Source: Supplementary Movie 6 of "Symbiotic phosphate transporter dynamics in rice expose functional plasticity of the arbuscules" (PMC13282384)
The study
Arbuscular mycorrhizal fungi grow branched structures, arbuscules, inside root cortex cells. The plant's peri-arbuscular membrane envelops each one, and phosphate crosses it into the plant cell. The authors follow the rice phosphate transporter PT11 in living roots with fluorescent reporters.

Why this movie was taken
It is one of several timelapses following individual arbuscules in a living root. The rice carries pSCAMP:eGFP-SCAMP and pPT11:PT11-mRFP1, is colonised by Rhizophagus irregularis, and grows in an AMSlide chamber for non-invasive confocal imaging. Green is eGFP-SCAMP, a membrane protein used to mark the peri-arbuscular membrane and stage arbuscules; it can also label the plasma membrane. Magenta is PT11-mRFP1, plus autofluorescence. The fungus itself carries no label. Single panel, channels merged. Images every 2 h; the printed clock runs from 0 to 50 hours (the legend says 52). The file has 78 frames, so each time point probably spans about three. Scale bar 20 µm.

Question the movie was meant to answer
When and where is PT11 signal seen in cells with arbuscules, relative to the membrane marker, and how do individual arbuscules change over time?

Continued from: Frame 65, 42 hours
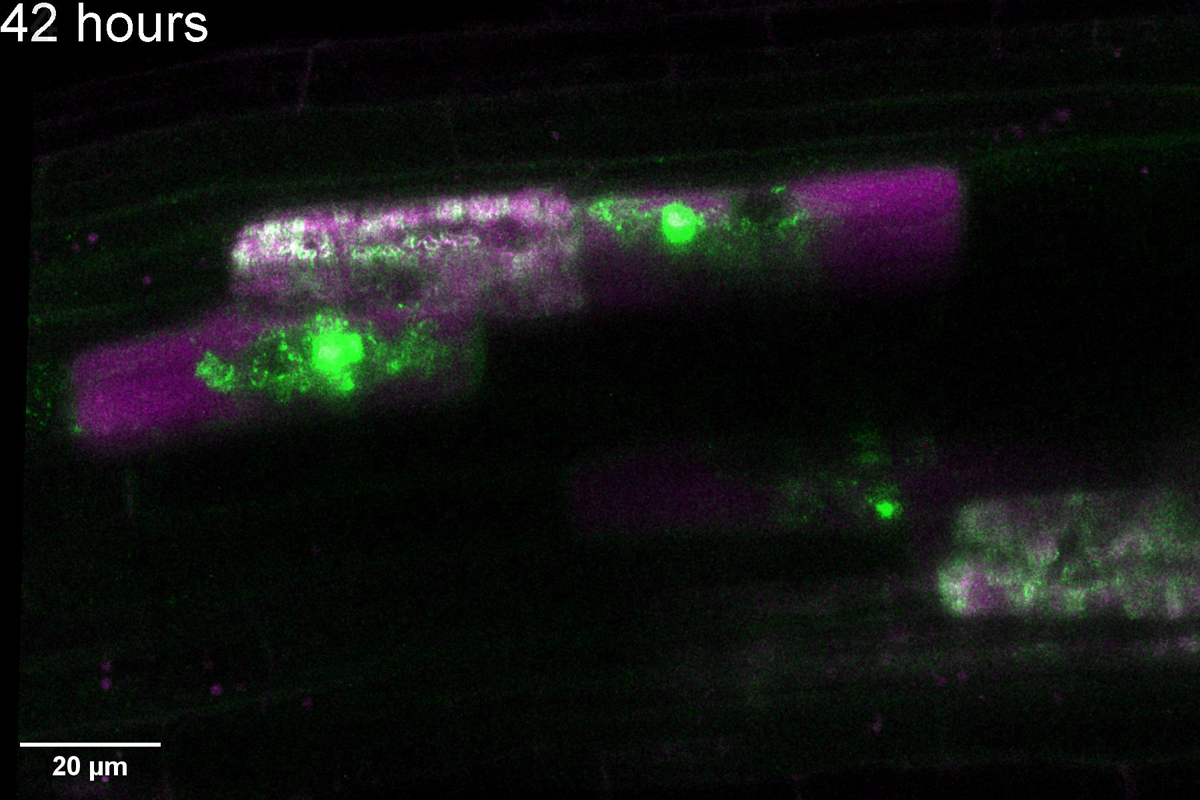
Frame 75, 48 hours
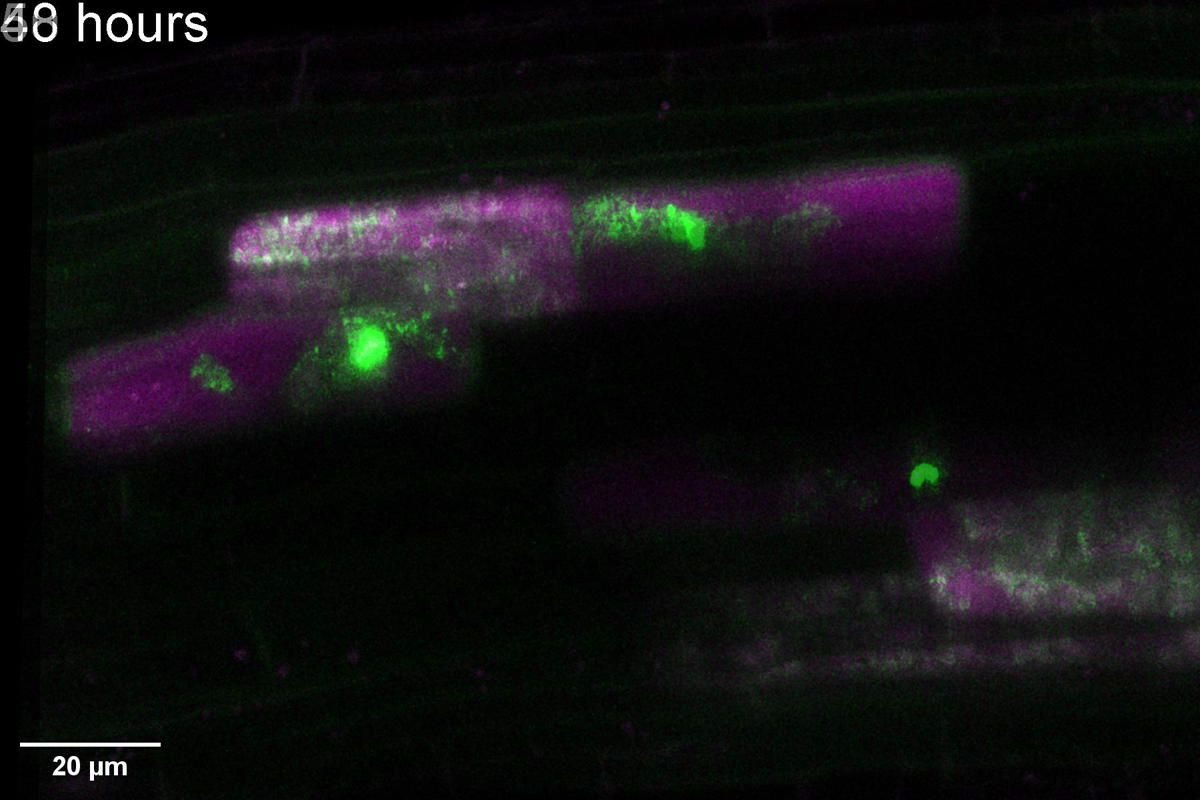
The collapsing host cells are still clearing their arbuscules, and the SCAMP-rich remains now look detached. The deeper cell's compact body shifts roughly 8-17 µm between successive 2-hour images, ending near the end wall of the youngest arbuscule's cell; each distinct time point shows a single bright body there, so one body probably moved. The far upper-file cell's clump crosses from one side wall to the other, then appears next to the remaining granules near the shared end wall. Cytoplasmic streaming in a living host could carry such bodies, although drift in a vacuole or turnover into new clumps is possible. In another of the study's timelapses, bright SCAMP bodies also sit in cells with only young arbuscules, so such bodies need not be collapse debris. The brightest arbuscule's central mass persists, still with a PT11-channel core, while its granules thin.

The upper-file neighbour loses its crisp, winding SCAMP outlines and looks more diffusely PT11-rich: perhaps early decline, or a focus change. PT11-channel haze also appears at the youngest arbuscule's end, but most of its meshwork remains.

In the file beside it, the long, faint structure keeps SCAMP and PT11 together and changes little in brightness, as expected of an arbuscule that is established there.

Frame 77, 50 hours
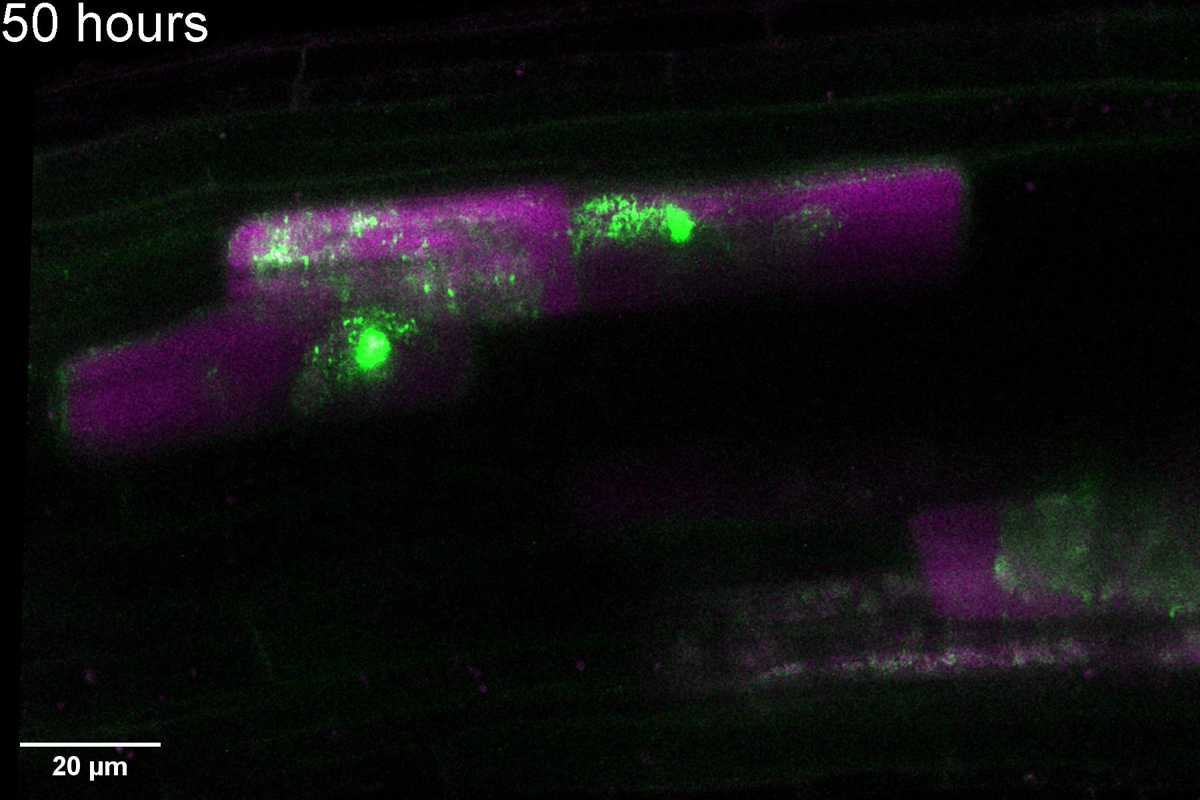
The host cells now begin dismantling the last two mature arbuscules, which resolves the doubts at 48 hours. The youngest withdraws about 9 µm from its cell end, and uniform PT11-channel haze fills the vacated space up to the wall. Its remaining branches lose more PT11 than SCAMP, again suggesting that the transporter leaves first. PT11 was first detected here at 26 hours, so retraction follows within about 22-24 hours, much as in the brightest arbuscule. The upper-file neighbour, which gained PT11 at 4 hours, kept it for about 44, and the deeper arbuscule for only about 16, so these cells show no fixed lifespan.

The upper-file neighbour also loses its branched texture: haze replaces it near the shared end wall and SCAMP breaks into bright bodies, so decline now looks likelier than a focus change.

The deeper cell's compact body vanishes, but the haze in that cell also dims by over a third, so leaving focus is as likely as clearance. The brightest arbuscule's central mass persists. The adjacent file keeps SCAMP and PT11 together in small loops, supporting a younger arbuscule there.

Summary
Rice cortex cells build peri-arbuscular membrane around fungal branches, load PT11 onto it, then dismantle it cell by cell. At 0 hours, SCAMP outlines a coarse arbuscule without visible PT11. PT11 joins it as a trace at 2 hours and clearly by 4, as fine branches fill in, and by 10 hours several cells hold PT11-bearing arbuscules, probably expanding the surface for phosphate uptake.

Collapse is staggered. The deeper arbuscule shrinks from 20-24 hours, the brightest from 26, and the far upper-file one between about 28 and 36. Branches withdraw, diffuse PT11-channel signal fills the vacated cell, and SCAMP condenses into granules and large clumps, conspicuous at 42 hours.

Meanwhile a late arbuscule, clear by 18 hours, gains PT11 at 26-28 and retracts by 50. The upper-file neighbour stays PT11-rich until about 48 hours and is declining by 50. In an adjacent file, a structure with SCAMP and PT11 together emerges from 30-36 hours and persists, probably a younger arbuscule.

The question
The movie answers this partly, but well for sequence. PT11 appears on SCAMP-marked membrane around fine branches, after that membrane is already visible: SCAMP alone at 0 hours, a PT11 trace at 2, overlap from 4-6 and at 10; in the youngest arbuscule, SCAMP alone at 18-24 hours, a trace at 26 and overlap at 28. PT11 is not evident at cell borders away from arbuscules. During collapse (28, 42 and 50 hours), distinct PT11 largely leaves the membrane while SCAMP persists in remnants. Arbuscules thus grow, persist and collapse individually.

A single two-dimensional view, 2-hour sampling, detection limits, focus changes and autofluorescence leave exact onset, fine-branch specificity and the nature of the diffuse signal unresolved. Phosphate transport was not measured.

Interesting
1. Diffuse PT11-channel signal fills space free of branches and stops at cell walls. In the brightest arbuscule's cell it rises from about 6 hours, some 20 hours before retraction, so it is not only a product of collapse. PT11-mRFP1, or its surviving mRFP1, may enter the vacuole throughout the arbuscule's life; mRFP1 tolerates acid and proteases better than GFP (PMC6032295). Confidence is moderate, because autofluorescence could contribute. Test with a tonoplast marker, colonised roots lacking mRFP1, spectral imaging and vacuolar-protease inhibition.

2. SCAMP remains in clumps up to about 9 µm across, some relocating between images, after most distinct PT11 has gone, although some clumps keep a PT11-channel core. Hosts may sort the two proteins differently or recycle membrane in mobile bodies. Bright SCAMP bodies also occur in cells with young arbuscules in another of the study's timelapses, so they are not specific to collapse. Loss is well supported; sorting is a guess, as GFP and mRFP1 differ in stability. Test by swapping fluorophores, adding endosome, autophagy and fungal-wall markers, and imaging volumes every few minutes.

3. PT11-bearing arbuscules last from first PT11 to first retraction about 16 hours in the deeper cell, 22-26 in three others and roughly 44 in the upper-file neighbour, which argues against a fixed lifespan. Local fungal phosphate supply or host state may set persistence. Asynchrony is clear; cause unknown. Test by tracking many arbuscules in three dimensions under different phosphate supplies, and in *pt11* mutants.

